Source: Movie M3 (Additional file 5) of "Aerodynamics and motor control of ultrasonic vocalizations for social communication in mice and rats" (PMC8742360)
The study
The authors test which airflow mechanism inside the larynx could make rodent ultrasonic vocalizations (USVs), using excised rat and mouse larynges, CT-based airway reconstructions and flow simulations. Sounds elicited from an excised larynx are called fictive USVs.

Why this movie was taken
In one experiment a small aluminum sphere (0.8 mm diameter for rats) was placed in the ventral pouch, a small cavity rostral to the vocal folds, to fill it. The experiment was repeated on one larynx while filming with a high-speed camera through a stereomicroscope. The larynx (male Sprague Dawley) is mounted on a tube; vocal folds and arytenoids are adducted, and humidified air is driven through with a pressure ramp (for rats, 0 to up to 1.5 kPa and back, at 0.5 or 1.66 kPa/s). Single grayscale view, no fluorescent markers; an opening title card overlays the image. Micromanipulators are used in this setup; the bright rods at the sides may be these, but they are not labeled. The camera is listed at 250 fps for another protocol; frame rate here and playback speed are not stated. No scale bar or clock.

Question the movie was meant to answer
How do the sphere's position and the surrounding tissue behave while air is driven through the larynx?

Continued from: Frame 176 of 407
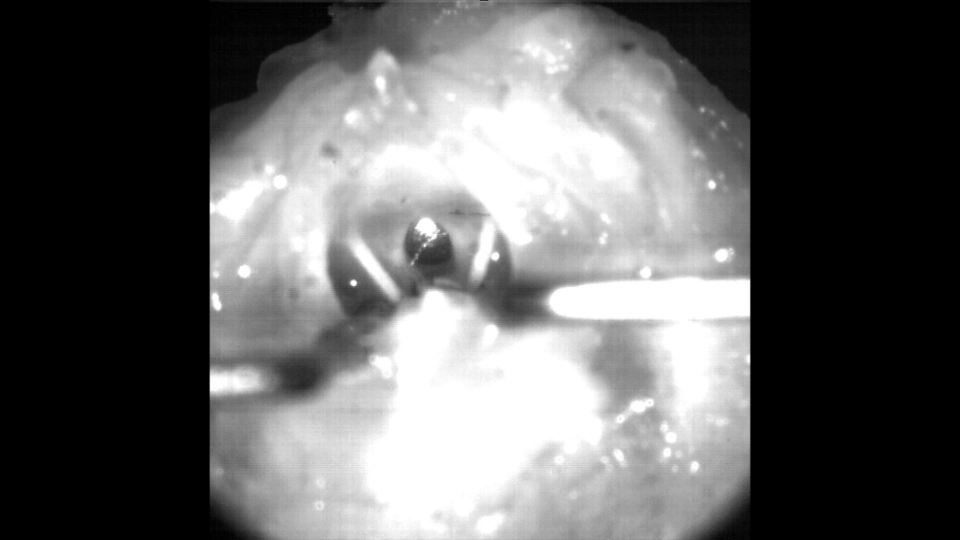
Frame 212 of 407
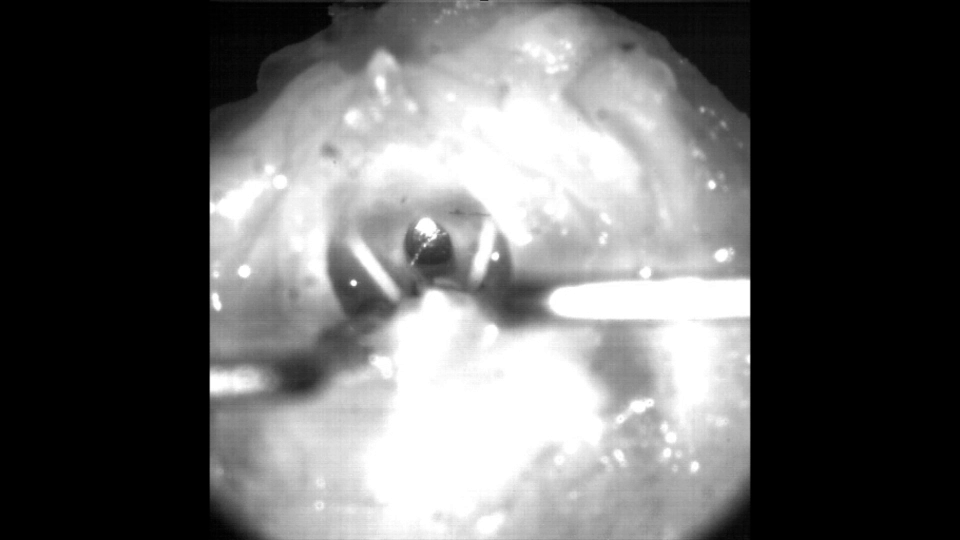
The larynx keeps its sphere seated, but its wet lining begins to change very slightly. The probable sphere, the bands, the ridge and the probable arytenoid tissue keep their places through another 36 frames, and no brief excursion appears. The two small glints in the dark recesses, one on each side of the airway, have begun to creep toward the midline, together by roughly 2 µm if the body's 0.8 mm width sets the scale. A shift of the whole preparation would carry both glints the same way, so their opposite movement hints that the wet surfaces are tilting. It is still too small to assign a cause.

The glints on the sphere and on the mucosa stay compact. If these surfaces were vibrating widely within each exposure, the glints would smear into streaks, so large vibration of the sphere or visible lining is unlikely, unless the exposure is very short. The folds themselves remain unresolved, so an aerodynamic whistle is neither excluded nor demonstrated.

Allowing for the repeated frames, an assumed 250 fps would put an ongoing ramp about 0.1 to 0.4 kPa higher than at frame 128.

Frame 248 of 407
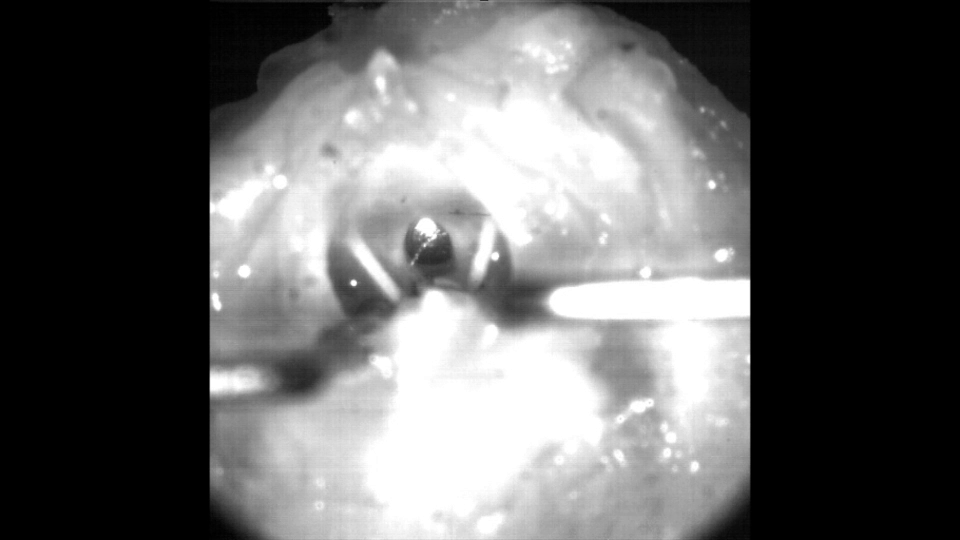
The larynx holds its posture over another 36 frames: the probable sphere stays seated between the pale bands, and the ridge and probable arytenoid tissue keep their distance from it. The paired glints in the recesses beside the airway continue to creep toward each other, now by roughly 3 µm in all, so the slight change in the wet lining is progressive.

The surface liquid is otherwise quiet. Air forced through a wet, narrow gap can push fluid into bubbles or ripples, but none appear around the sphere or ridge, and the glints on the sphere keep their pattern. That makes vigorous fluid displacement there unlikely, but a steady jet passing clear of the film, or no flow, would look the same.

The small brightness differences are a regular flicker of the whole view, repeating about every 2.5 camera images. If it is 100 Hz ripple from a mains lamp, it would match about 250 fps, though other rates would fit too. At that rate an ongoing ramp would have added about 0.16 to 0.5 kPa since frame 128.

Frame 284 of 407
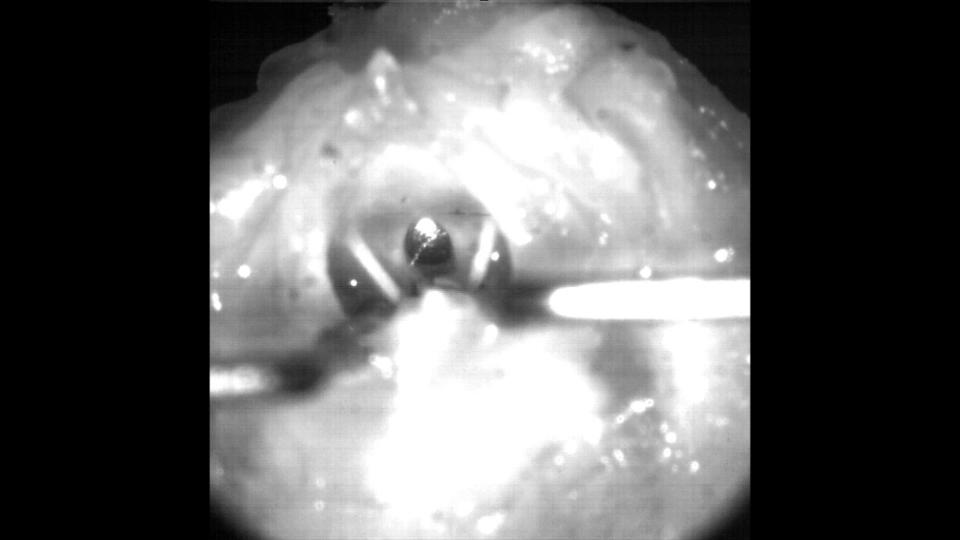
The larynx still holds the sphere in place through another 36 frames, with its outline between the pale bands and its relation to the probable arytenoid tissue unchanged. The lining beside the airway keeps changing slightly: the paired glints have now drawn roughly 4 µm closer, while glints on the outer tissue show no such paired inward movement.

What could hold the sphere is worth considering. An aluminum sphere of 0.8 mm weighs under 1 mg, so gravity alone would retain it only weakly. The pouch walls and the capillary pull of the wet mucosal film probably do more. The jet need not push squarely on it either: in the study's own flow simulation with the pouch filled, the jet skims past the filling and strikes the wall farther rostral. Its stillness therefore need not mean that no air is passing.

At an assumed 250 fps, an ongoing ramp would have added about 0.2 to 0.7 kPa since frame 128, but airflow itself remains unseen.

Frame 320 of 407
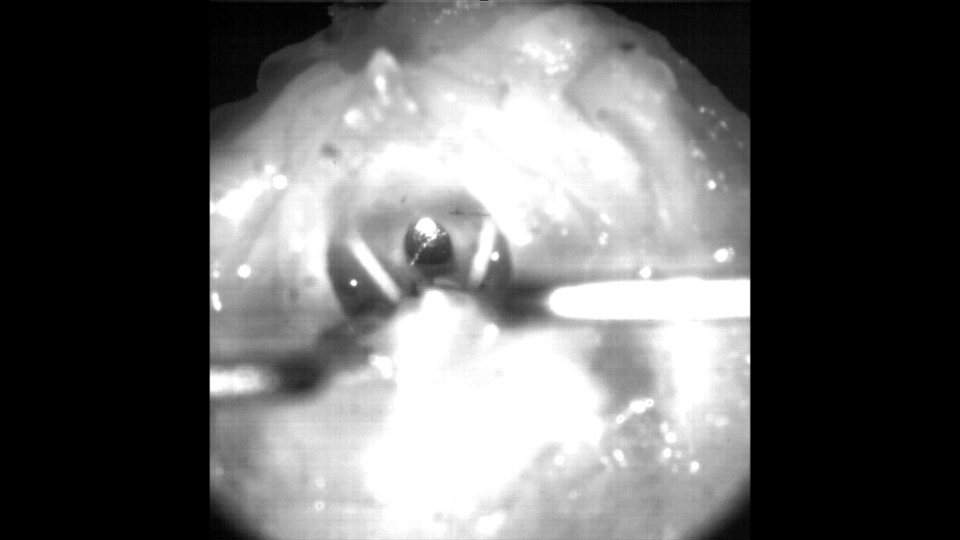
The larynx keeps the sphere between the pale bands through another 36 frames, and the tissue facing it and along the larger rod neither shifts nor stretches. The paired glints beside the airway have now converged by roughly 5 to 6 µm. Because the rods hold still, readjustment of the bracing is an unlikely cause; rising air pressure, slow tissue relaxation, or a draining or drying liquid film could each tilt the wet surfaces this way.

The sphere's steady position shows only that its occupation of the pouch has not visibly changed, not how completely it fills it. This matters because a rigid sphere in a soft-walled pouch may leave crevices, and any remaining air space could still interact with the jet. If the sphere does block most of the cavity, its stability would mean the block persists without needing the tissue to grip it harder.

At an assumed 250 fps, an ongoing ramp would have added about 0.25 to 0.85 kPa since frame 128, but airflow remains unseen.

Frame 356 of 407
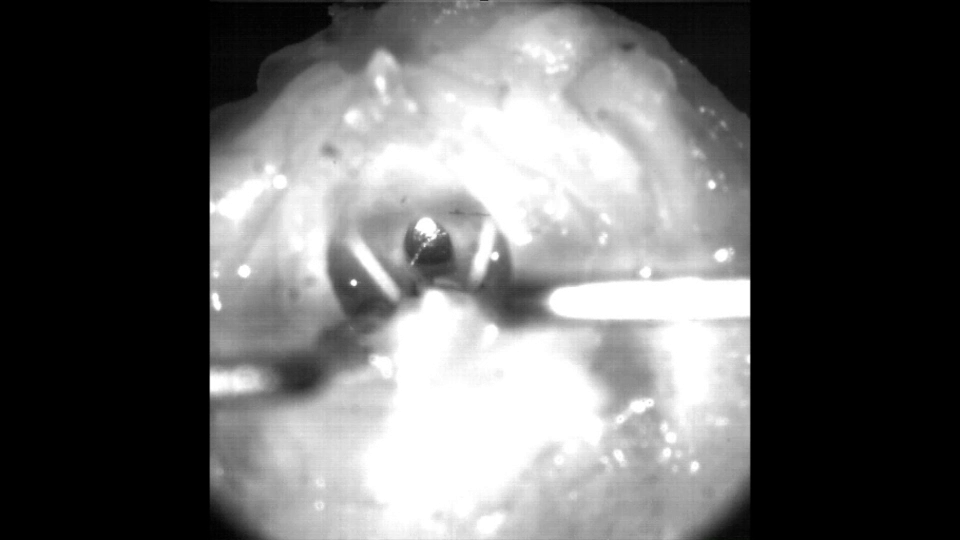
The larynx holds its posture through another 36 frames. The probable sphere stays seated between the pale bands, and the tissue facing it keeps its distance. The only local change is still the slow convergence of the paired glints, now roughly 7 µm, which points to a slight tilt or thinning of the wet lining on both sides of the airway.

In a living rat, laryngeal muscles can reshape the airway during a call. This excised larynx has no neural drive, so such a change must come passively from air pressure, handling, slow relaxation or movement of surface liquid. The two-sidedness favours something acting on the airway as a whole, such as air pressure or drying by the airstream, but does not choose between them.

At an assumed 250 fps, an ongoing ramp would have added about 0.3 to 1.0 kPa since frame 128. Even the faster ramp would then still be below its 1.5 kPa maximum if it began there. The unknown playback speed and start of the ramp keep this conditional, and the near-stillness alone does not show whether the larynx whistles.

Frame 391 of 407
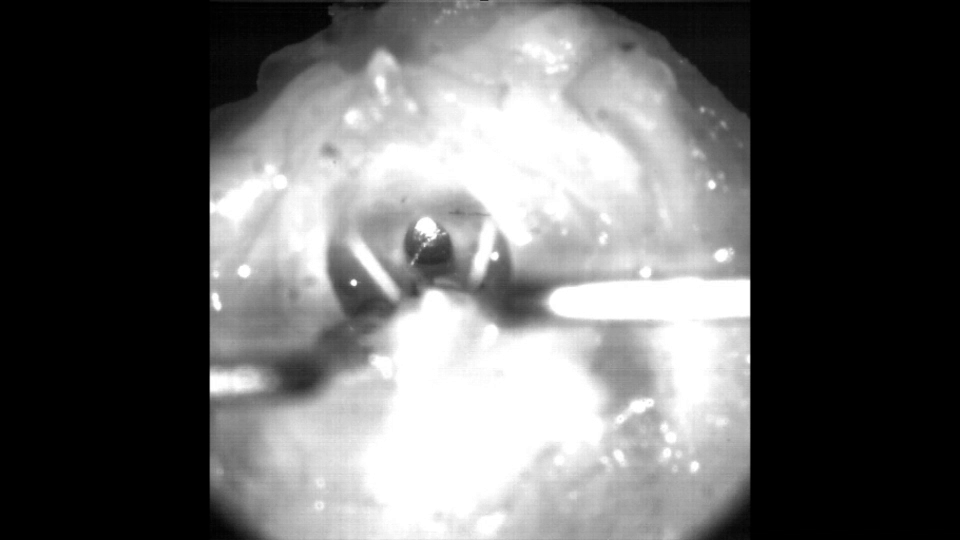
The larynx keeps its posture through another 35 frames, and its slow change keeps its direction. The probable sphere remains seated between the pale bands, and the tissue facing it and beside the larger rod neither spreads nor recoils, while the paired glints beside the airway have converged by roughly 8 µm without turning back.

Recoil matters because the pressure ramp also comes back down. Laryngeal tissue is viscoelastic, so mucosa deformed by rising pressure should relax as pressure falls, probably with a lag. The absence of any reversal fits a pressure still rising or held, but equally fits drying, drainage or slow creep that has nothing to do with the ramp. An assumed 250 fps and a start at frame 128 would put even the faster ramp still rising, at about 1.2 kPa, but the ramp may have started at another time.

The frames support a stable sphere over the stretch followed. Whether that stability held under airflow, and whether the larynx whistled, would need the matching pressure and sound recordings.

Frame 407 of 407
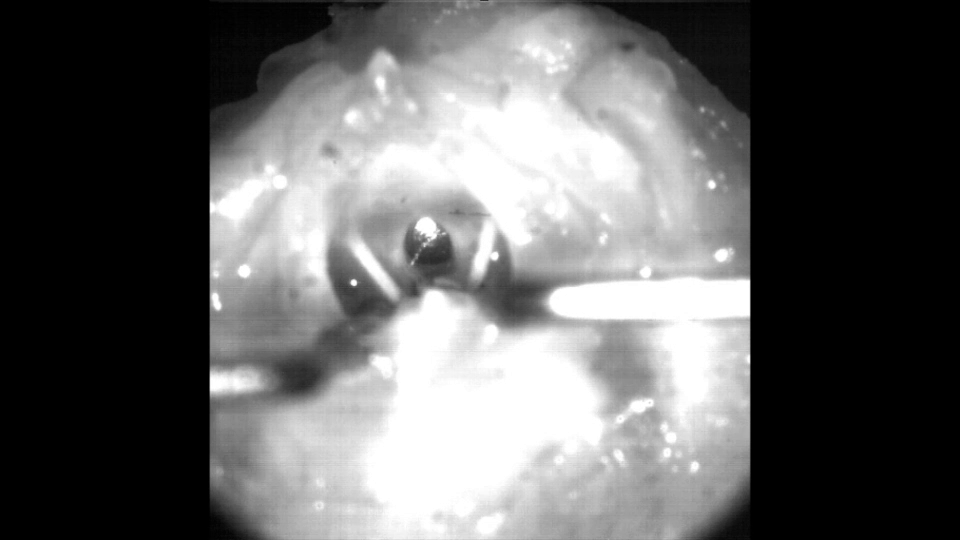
The larynx ends the sequence with the sphere where it began: it stays seated, the tissue facing it neither spreads nor recoils, and the mucosa along the larger rod keeps its contours. The wet surfaces beside the airway have changed slightly, because the paired glints in the recesses end roughly 10 µm closer together, drawn toward the midline from both sides.

The stable geometry also bears on what the pale bands are. Adducted vocal folds should lie nearly together, and folds converge toward their ventral attachment, but these bands stay clearly apart on either side of the sphere and diverge toward the pouch. This fits supraglottal or pouch margins better than fold edges, though elongated reflections from wet tissue remain possible.

If air was driven, it moved the sphere too little or too fast to resolve, and at most tilted the lining slightly. A lodged sphere would then have obstructed the pouch consistently, making it a steady test of whether whistling needs that cavity open. The frames alone cannot confirm airflow, complete filling or a fictive USV.

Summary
In a rat's larynx, lung pressure drives a jet through the narrow gap between adducted folds. In the proposed whistle mechanism, structures downstream of that gap feed back on the jet to make ultrasound, without needing fold vibration. The ventral pouch lies just rostral to the folds, and filling it tests whether its open cavity matters. Here a pressure ramp replaces breathing, and imposed adduction replaces muscle action.

From frame 128 to 407, the larynx kept its sphere in place. The probable sphere held its midline seat to within about 4 µm, taking its visible width as 0.8 mm, the pale bands kept their spacing, and the tissue opposite, probably arytenoid, neither spread nor lifted. No brief excursion appears between the sampled frames. One small change did occur: from about frame 176 to 212 onward, paired wet glints in the recesses beside the airway crept toward the midline from both sides, by roughly 10 µm together at the end. The brightening up to frame 142 was the clip fading in from black, and frames before 112 show only the title or black. One frame in three repeats the one before, so 112 to 407 holds about 197 camera images, about 0.8 s if filmed at 250 fps. No clock or pressure trace is shown, so real durations and load are unknown.

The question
The movie answers the question partly. The probable sphere stays in place, and the surrounding tissue shows only a very slight, progressive change at its wet surface; comparing frames 148, 248 and 407 shows this best. This supports a stable obstruction at the pouch rather than a sphere that rolls, lifts or is expelled.

The frames do not show when air flows. The title calls this a fictive USV, so the authors present it as whistling, but stability under pressure rests on their protocol. Regular sway of the sphere or bands by more than about 2 µm should have shown at rates the camera could follow; faster or smaller vibration could go unresolved, and the glottal gap is not identifiable. Complete filling, and whether filling alters or abolishes whistling, need sound and pressure recordings.

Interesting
1. The paired glints beside the airway move in opposite directions, toward the midline, while the sphere's rim and most outer tissue barely move. That excludes a simple shift of the preparation or lamp. Air pressure tilting the lining, slow tissue relaxation, or a film draining or drying could each do it. Confidence is moderate to high for the movement, low for the cause. Filming the same larynx with no air, then through a full ramp up and down, would separate them: a pressure effect should reverse.

2. The dark body is nearly as wide as it is tall, as a sphere should be, but its edge facing the arytenoids looks flattened. A tissue rim may cover it there and help retain it, or that edge may be a reflected boundary. Confidence is moderate for the shape, low for the cause. Micro-CT with the sphere in place would show its fit and any remaining air space.

3. The two sides of the airway differ: one pale band is longer and more slanted, with a larger dark recess beside it. This could reflect uneven adduction, natural asymmetry or oblique viewing, and uneven adduction might steer the jet. Confidence is low. Tilting the larynx and adjusting each side while recording sound would test it.

4. A beaded line of glints crosses the sphere and persists to frame 407. It may be a mucus or liquid film, which could help hold the sphere and seal crevices, or simply reflected lighting. Confidence is low. Moving the lamp, then comparing blotted and wetted preparations, would separate these.

